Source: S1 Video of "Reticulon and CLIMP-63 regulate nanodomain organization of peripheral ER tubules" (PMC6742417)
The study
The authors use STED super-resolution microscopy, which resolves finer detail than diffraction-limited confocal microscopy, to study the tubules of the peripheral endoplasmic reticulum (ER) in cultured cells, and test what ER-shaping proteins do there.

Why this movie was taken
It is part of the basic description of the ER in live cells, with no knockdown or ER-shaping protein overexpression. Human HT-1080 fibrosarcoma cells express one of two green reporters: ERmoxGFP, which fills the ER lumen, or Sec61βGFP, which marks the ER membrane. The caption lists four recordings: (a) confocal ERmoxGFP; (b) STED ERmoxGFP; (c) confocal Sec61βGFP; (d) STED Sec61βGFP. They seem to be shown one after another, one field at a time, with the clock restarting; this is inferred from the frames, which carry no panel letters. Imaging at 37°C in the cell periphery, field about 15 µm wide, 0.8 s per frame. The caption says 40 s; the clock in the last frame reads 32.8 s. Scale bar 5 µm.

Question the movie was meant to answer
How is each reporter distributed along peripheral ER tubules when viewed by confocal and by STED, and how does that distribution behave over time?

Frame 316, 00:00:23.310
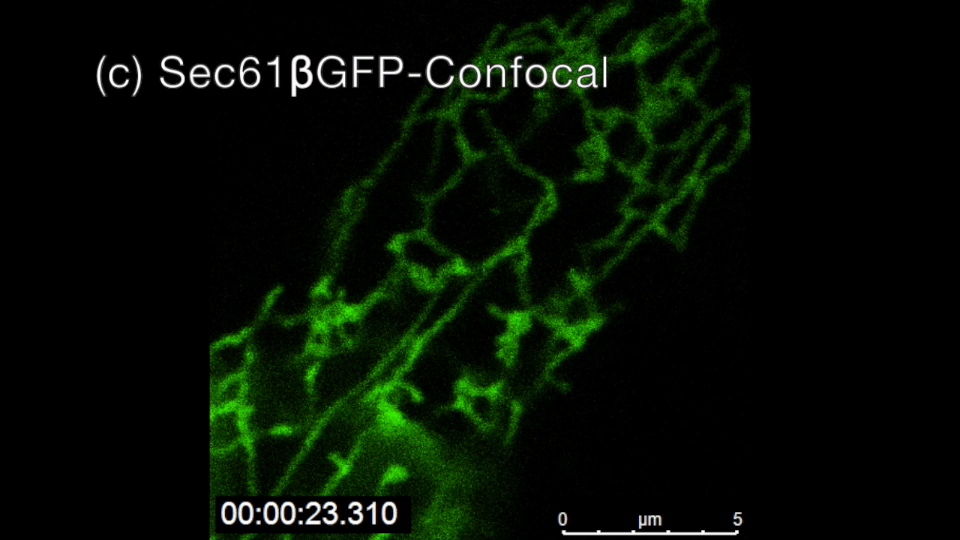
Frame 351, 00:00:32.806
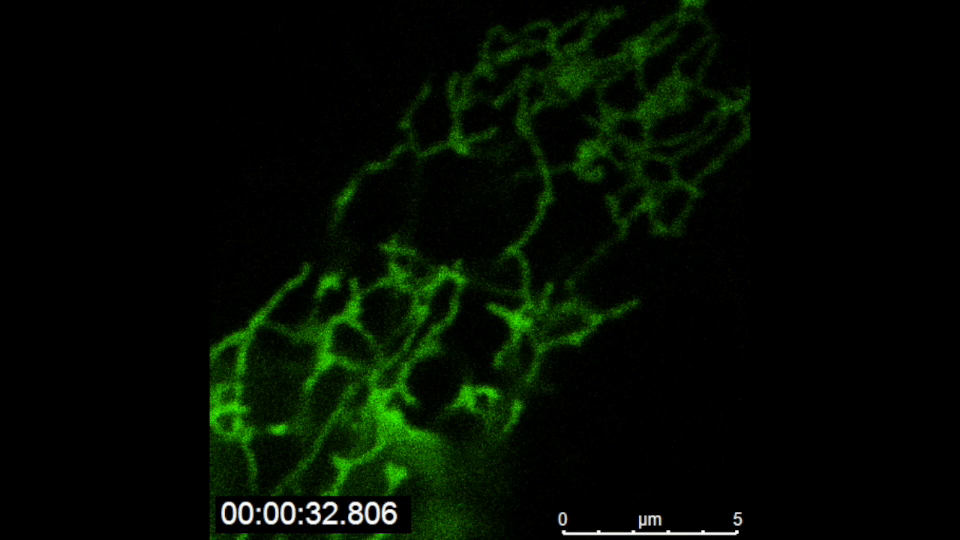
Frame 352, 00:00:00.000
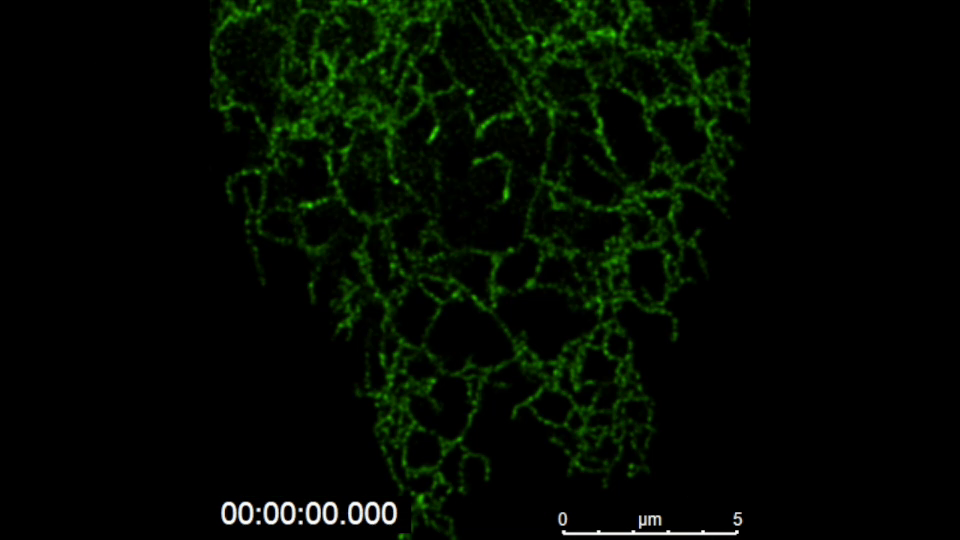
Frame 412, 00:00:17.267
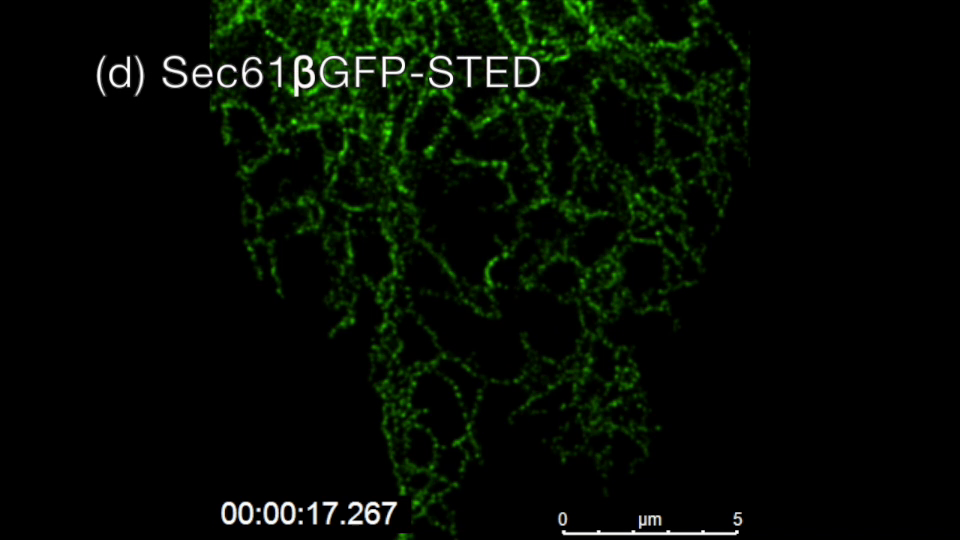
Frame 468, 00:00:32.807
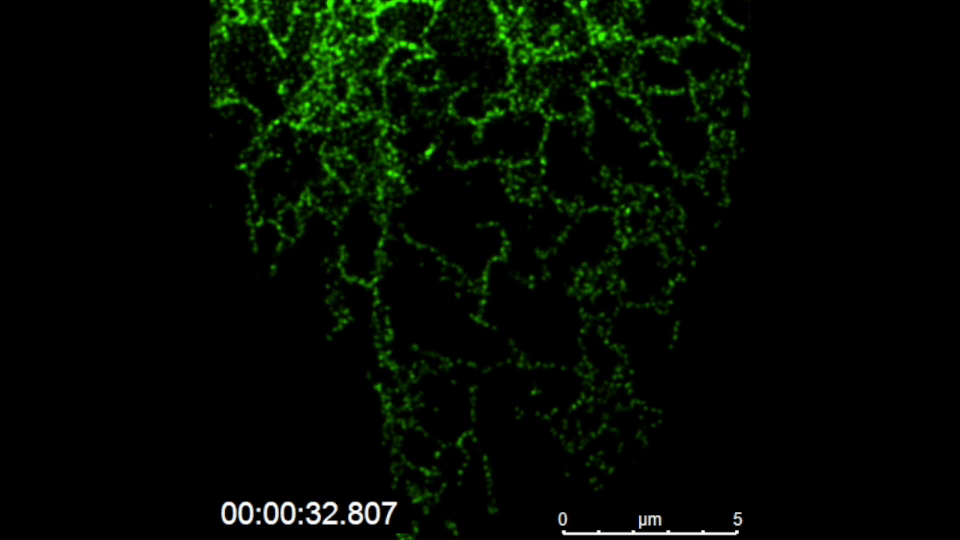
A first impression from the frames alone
Membrane marker becomes more bead-like as the recording proceeds, in step with dimming. Seen: at 0–6 s many tubules, including the hook, the arc above it and several polygon walls, look fairly smooth with gentle swellings. From about 14 s the same kinds of tubule break into separate dots, and by 33 s the hook itself is a dotted line. Inference: beading is therefore not a fixed property of the membrane at this sampling. Either falling photon counts fragment a smoother signal, or STED light causes real constriction or clustering of ER membrane over time. This bears directly on the movie's question, because late frames would overstate beading if the cause is noise.

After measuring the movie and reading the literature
ER beading grows during filming, probably from noise
In one filmed cell, the tubules of the ER network look more and more like strings of beads, but most of the added beading does not stay in place from one frame to the next, which fits image noise better than lasting pinching of the membrane, although fast-moving beads are not ruled out.

Whether noise causes the rise could not be tested directly: raw photon counts, deconvolution settings and a second STED power are unavailable. What follows is one Sec61beta STED cell.

The ER membrane reporter does look more beaded as recording proceeds. In 39 unique frames, variation along traced tubules rises from about 0.30 to 0.41, and near-empty stretches from 0.4% to about 4%. Linear display gain cannot do this.

The link with dimming is loose. The lower edge loses half its signal, the middle holds steady and the interior brightens. Beading rises most at the edge, less in the middle and least in the interior.

A lasting constriction or cluster should still be there 0.86 s later; noise should not. I split the variation into a part shared by consecutive frames and a part not shared. The shared part is flat (0.014, 0.017, 0.012); the unshared part nearly doubles (0.053, 0.071, 0.098). The same measure finds persistent structure in both confocal panels, and nothing rising there. So most of the added beading is not growth of lasting structure. Uniform simulated tubules, given shot noise and deconvolved, reproduce early and late contrast at about two and one photons per pixel. Those numbers are fitted, so this shows that noise is sufficient, not that it is the cause. The paper did deconvolve its STED images, and deconvolution is known to amplify noise.

Several results count against a simple noise account. Lumenal panel b halves in brightness but its unshared part rises only 28%. In panel d the unshared part rises 38% and 51% in regions that brighten, against 96% where it dims. Tubule brightness falls only 13%, while the fit needs a halving. Shared variance rises a little at the lower edge. Averaging frames did not favour noise. In S3 and S4, beading rises in 3 of 6 lumenal tubules, only one of which dims. Persistent structure exceeds chance throughout, so nanodomains are not disproved.

Real beads moving within 0.86 s would also be unshared, and the paper describes rapid lumenal oscillations. I put noise plus deconvolution at 65%, clipping at 9%, faster bead motion at 14% and lasting change at 7%.

The paper cites this movie for periodicity; Figs 1, 4 and 6 show nothing about change over such a recording. Verdict: a real trend, probably an ordinary imaging artefact, and a caution against reading late single frames as membrane structure.

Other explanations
1. Real beads that become more mobile or oscillate faster. About 14%. For: they too would be unshared at 0.86 s; the paper describes lumenal periodicities as rapidly oscillating. Against: weak evidence only, from the lumen: in S3 control, frame correlation is 0.36 at 40 ms and still 0.27 at 40 frames, as for a static pattern plus frame noise or faster motion. The four ordinary tests here cannot separate this from noise.
2. Lasting constriction or clustering caused by STED light. About 7%. For: time predicts beading beyond brightness; beading rises in the middle without dimming; beads narrow slightly; shared variance rises in the lower region. Against: shared variance over the whole measured field is flat, and the equally scanned top changes least in absolute terms.
3. Clipping or offset of faint signal. About 9%. For: subtracting 10 grey levels from the first frame gives CV 0.399, gap 0.047, mean 8.05, dark 0.729, close to the last frame. Against: the persistence it would give was not tested; peak levels hold (p99.5 in the middle 122 to 143). It may act together with noise.
4. Focus drift or ER movement. Remaining 5%, and a possible contributor: the top brightens 67% while the edge halves. Untested.
5. Linear display gain or repeated frames as the cause: excluded.

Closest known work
Nearest: PMC11751374 (opened, passages). Same: Richardson-Lucy deconvolution amplifies noise, most strongly near the frequency cutoff. Differs: theory for incoherent, widefield imaging, no STED, ER or time course. What is left as new is only the measurement that in this one cell the added beading is mostly not shared between frames; that is a data-quality note, not biology.
PMC10402078 (opened, passages): deconvolution turns noise into mottling; not ER.
PMC11935122 (opened, passages): live ER STED, compares adjacent frames to tell structure from network hallucination; same logic, different processing; passages read do not describe rising beading.
PMC6314542 (opened, passages): live STED of SNAP-Sec61beta tubules, analysed on raw data; passages read do not describe beading with time.
PMC8531054 (abstract in search only): noise variance of STED images by image correlation.

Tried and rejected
Rejected: 'contrast follows displayed local brightness'; brightness-matched segments still show a rise with time, and regional and cross-panel comparisons disagree with it.
Failed or weak tests: patch persistence crashed. A +-4 px shift tolerance inflated the null; panel d persistence was 0.57 early and 0.47 late, nulls 0.44 and 0.43, so it was repeated with +-2 px. Simulated static beads gave 0.66-0.77 and uniform tubules 0.38-0.40 at 1-2 photons under the +-4 px test: the data lie between, so neither extreme fits. Three-frame averaging was inconclusive and, if anything, against noise.
Limits of the main test: only segments nearly still between frames are used, their number falls from 373 to 245, they come from one cell, and no simulated motion was included. No test used raw data.

